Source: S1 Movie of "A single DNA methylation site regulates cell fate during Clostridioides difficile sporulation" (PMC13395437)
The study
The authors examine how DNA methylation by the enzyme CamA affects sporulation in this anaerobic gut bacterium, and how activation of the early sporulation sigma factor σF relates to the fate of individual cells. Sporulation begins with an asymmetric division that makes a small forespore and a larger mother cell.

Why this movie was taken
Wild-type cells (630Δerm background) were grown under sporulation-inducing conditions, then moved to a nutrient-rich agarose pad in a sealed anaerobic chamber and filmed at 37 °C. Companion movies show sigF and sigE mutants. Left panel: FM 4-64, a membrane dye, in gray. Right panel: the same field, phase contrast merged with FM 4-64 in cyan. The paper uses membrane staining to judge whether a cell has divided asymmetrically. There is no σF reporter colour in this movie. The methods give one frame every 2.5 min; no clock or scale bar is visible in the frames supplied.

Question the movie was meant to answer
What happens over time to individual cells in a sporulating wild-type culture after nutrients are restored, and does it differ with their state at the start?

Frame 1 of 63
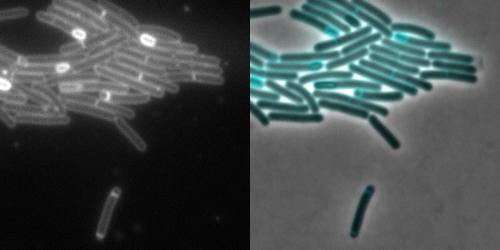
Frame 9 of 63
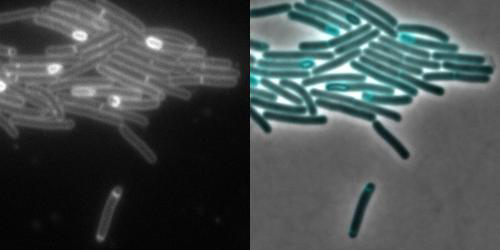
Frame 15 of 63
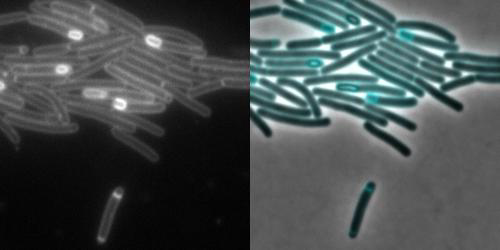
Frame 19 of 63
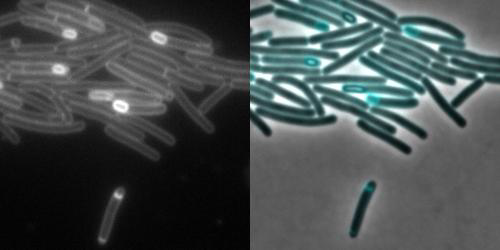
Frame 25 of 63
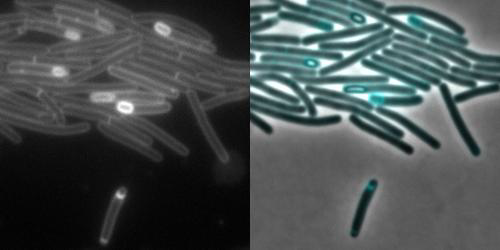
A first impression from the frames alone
A cell with a polar septum neither engulfs nor returns to division for about 155 min in rich medium. Seen: the cell keeps a strong membrane band close to one pole throughout. It lengthens by only about a fifth, mostly in the first hour, gains no midcell septum and shows no clear engulfment. A nearby cell closes its engulfment ring by about 35 min, and rods without a polar septum grow and divide. It has free space and the same pad, so crowding does not explain the arrest. Its opposite pole also carries a persistent bright membrane cap. Inference: polar septation may block vegetative return without ensuring progress to engulfment, so a stall state would lie between the two fates. Low or absent sigma-F or sigma-E activity, or an attempted second polar septum, could produce it. This is one cell.

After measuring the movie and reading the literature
A committed sporulating cell stays unengulfed for 155 minutes
One normal bacterium that had already walled off its future spore did not return to growth in rich medium, and although that wall bowed slightly and gathered membrane, the cell never wrapped the future spore during the 155 minutes filmed.

A sporulating C. difficile cell that has made its polar septum and is then fed can in principle return to dividing or go on to wrap its forespore. The isolated wild-type cell in S1 completes neither within 155 min. No reporter, DNA stain or longer film exists for it, so why it stops is untested.

The basic observation holds. The cell keeps one polar septum for 63 frames, lengthens by about a fifth, makes no midcell septum and closes no engulfment ring. A neighbour that began as a crescent closes at 33-40 min. The bright opposite pole is real, about twice as bright as one free rod's pole.

Two details change. Elongation is not concentrated in the first hour; about two thirds of the septum-to-cap increase comes later. And the septum is not inert: it is flat at frames 1-4, bows slightly into the mother cell by frames 7-10, and gathers about 2.5 to 3 times its initial excess membrane signal by frame 40 while body signal falls. The bow stays near one pixel, so I read this as probable early engulfment that stalls, about 50%.

The mutants help, with limits. The paper reports that sigF- cells regrow, so lack of regrowth suggests sigma-F acted. Five of five sigE- septa, from three cells, do not gain signal, whereas this septum goes from 310 to 762. Against that, sigE- septa start brighter, two are saturated at the start, and one is curved from frame 1. Maturation of a fresh septum followed by an early block is therefore a serious rival. So is slow engulfment: in S7 a forespore-sigma-F cell became phase-bright at about 130-150 min, close to where this film stops.

Across S1 and S2 I followed four wild-type cells: two engulfed and two did not. The second unengulfed cell, in S2, keeps a flat septum with no rise (287 to 295), so the rise-then-stall pattern is one of four.

The source paper already uses this cell. S12 Fig marks it 'does not resume growth', and the text takes the result as commitment to completing sporulation. Loss of regrowth is thus the paper's own finding. What I did not find in the passages read is that this exemplar remains unengulfed. The film supports loss of regrowth better than completion for it.

Outside the source, the nearest opened paper shows spoIID and spoIIP mutants arrested early in engulfment; sigF and sigE mutants block at septation. What remains is one or two wild-type examples after nutrient return, a modest case and not a demonstrated new fate.

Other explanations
(a) Slow but normal engulfment cut off by the end of filming, about 15%. For: membrane signal extends late. Against: the neighbour closes within 40 min, though it began as a crescent; the S7 cell has a distinct forespore by about 105 min and is phase-bright at about 130-150 min. Not excluded.
(b) Maturation of a freshly made septum, then arrest before any engulfment, including a sigE--like block, about 20%. For: dim start, sub-pixel bow, capped opposite pole, disporic forms in sigF and sigE mutants. Against: gain continues for tens of minutes and reaches both sides; no second compartment is resolved at the cap.
(c) Damaged cell or empty forespore, about 10%. For: no DNA or viability marker. Against: elongation to the end, no lysis, phase-dark body.
(d) No sigma-F activation, under 5%: would predict regrowth as in sigF-.
(e) Optical artefact, under 5%: septum brightens while body dims in the same cell. Uneven focus could affect thickness.

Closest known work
PMC13395437 (source; passages and figures opened): same cell, same non-resumption, sigma-F explanation. Left over: it is not reported to remain unengulfed.
PMC6221140 (opened passages; nearest outside paper): C. difficile spoIID and spoIIP mutants arrest at early engulfment without bulging; WT classed as flat, curved or engulfed septa. Same morphology; differs in being mutants at fixed times, without nutrient return. It also reports arrest with bulging in spoIIQ and spoIIIAH mutants.
PMC3738446 and PMC3789829 (opened passages): sigF and sigE mutants block at asymmetric division with disporic or multiple septa; resembles rival (b); no return to rich medium.
PMC3213189 (opened passages): B. subtilis single cells commit all-or-none and proceed to spores; no stalled class in the passages read.
PMC4982068, PMC4605598, PMC5104909 (not opened; openings only): engulfment-complex mutants; B. subtilis escape from aborted sporulation.
Left as new: one to two WT examples after nutrient return.

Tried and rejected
Segmentations in checks (clipped at crop edge) and 8 (merged neighbours after frame 35) discarded for length. Phase-edge lengths and compartment trace in a check rejected for panel shift. Bleaching rejected as cause of septal brightening (body falls while septum rises). The idea that the cell is simply sigE--like was weakened, not excluded: 5 of 5 sigE- septa do not gain signal, but they start brighter and 2 begin saturated. Curvature alone rejected as proof of engulfment, since a sigE- septum is curved from the start. The engulfing neighbour saturates at 255, so its intensity is not a usable positive control for the rise; its ring closure is a positive control by eye only. The frames 51-55 rows in a check used a drifted axis and are not relied on; for the record the WT band there is 696, below its 762 maximum.

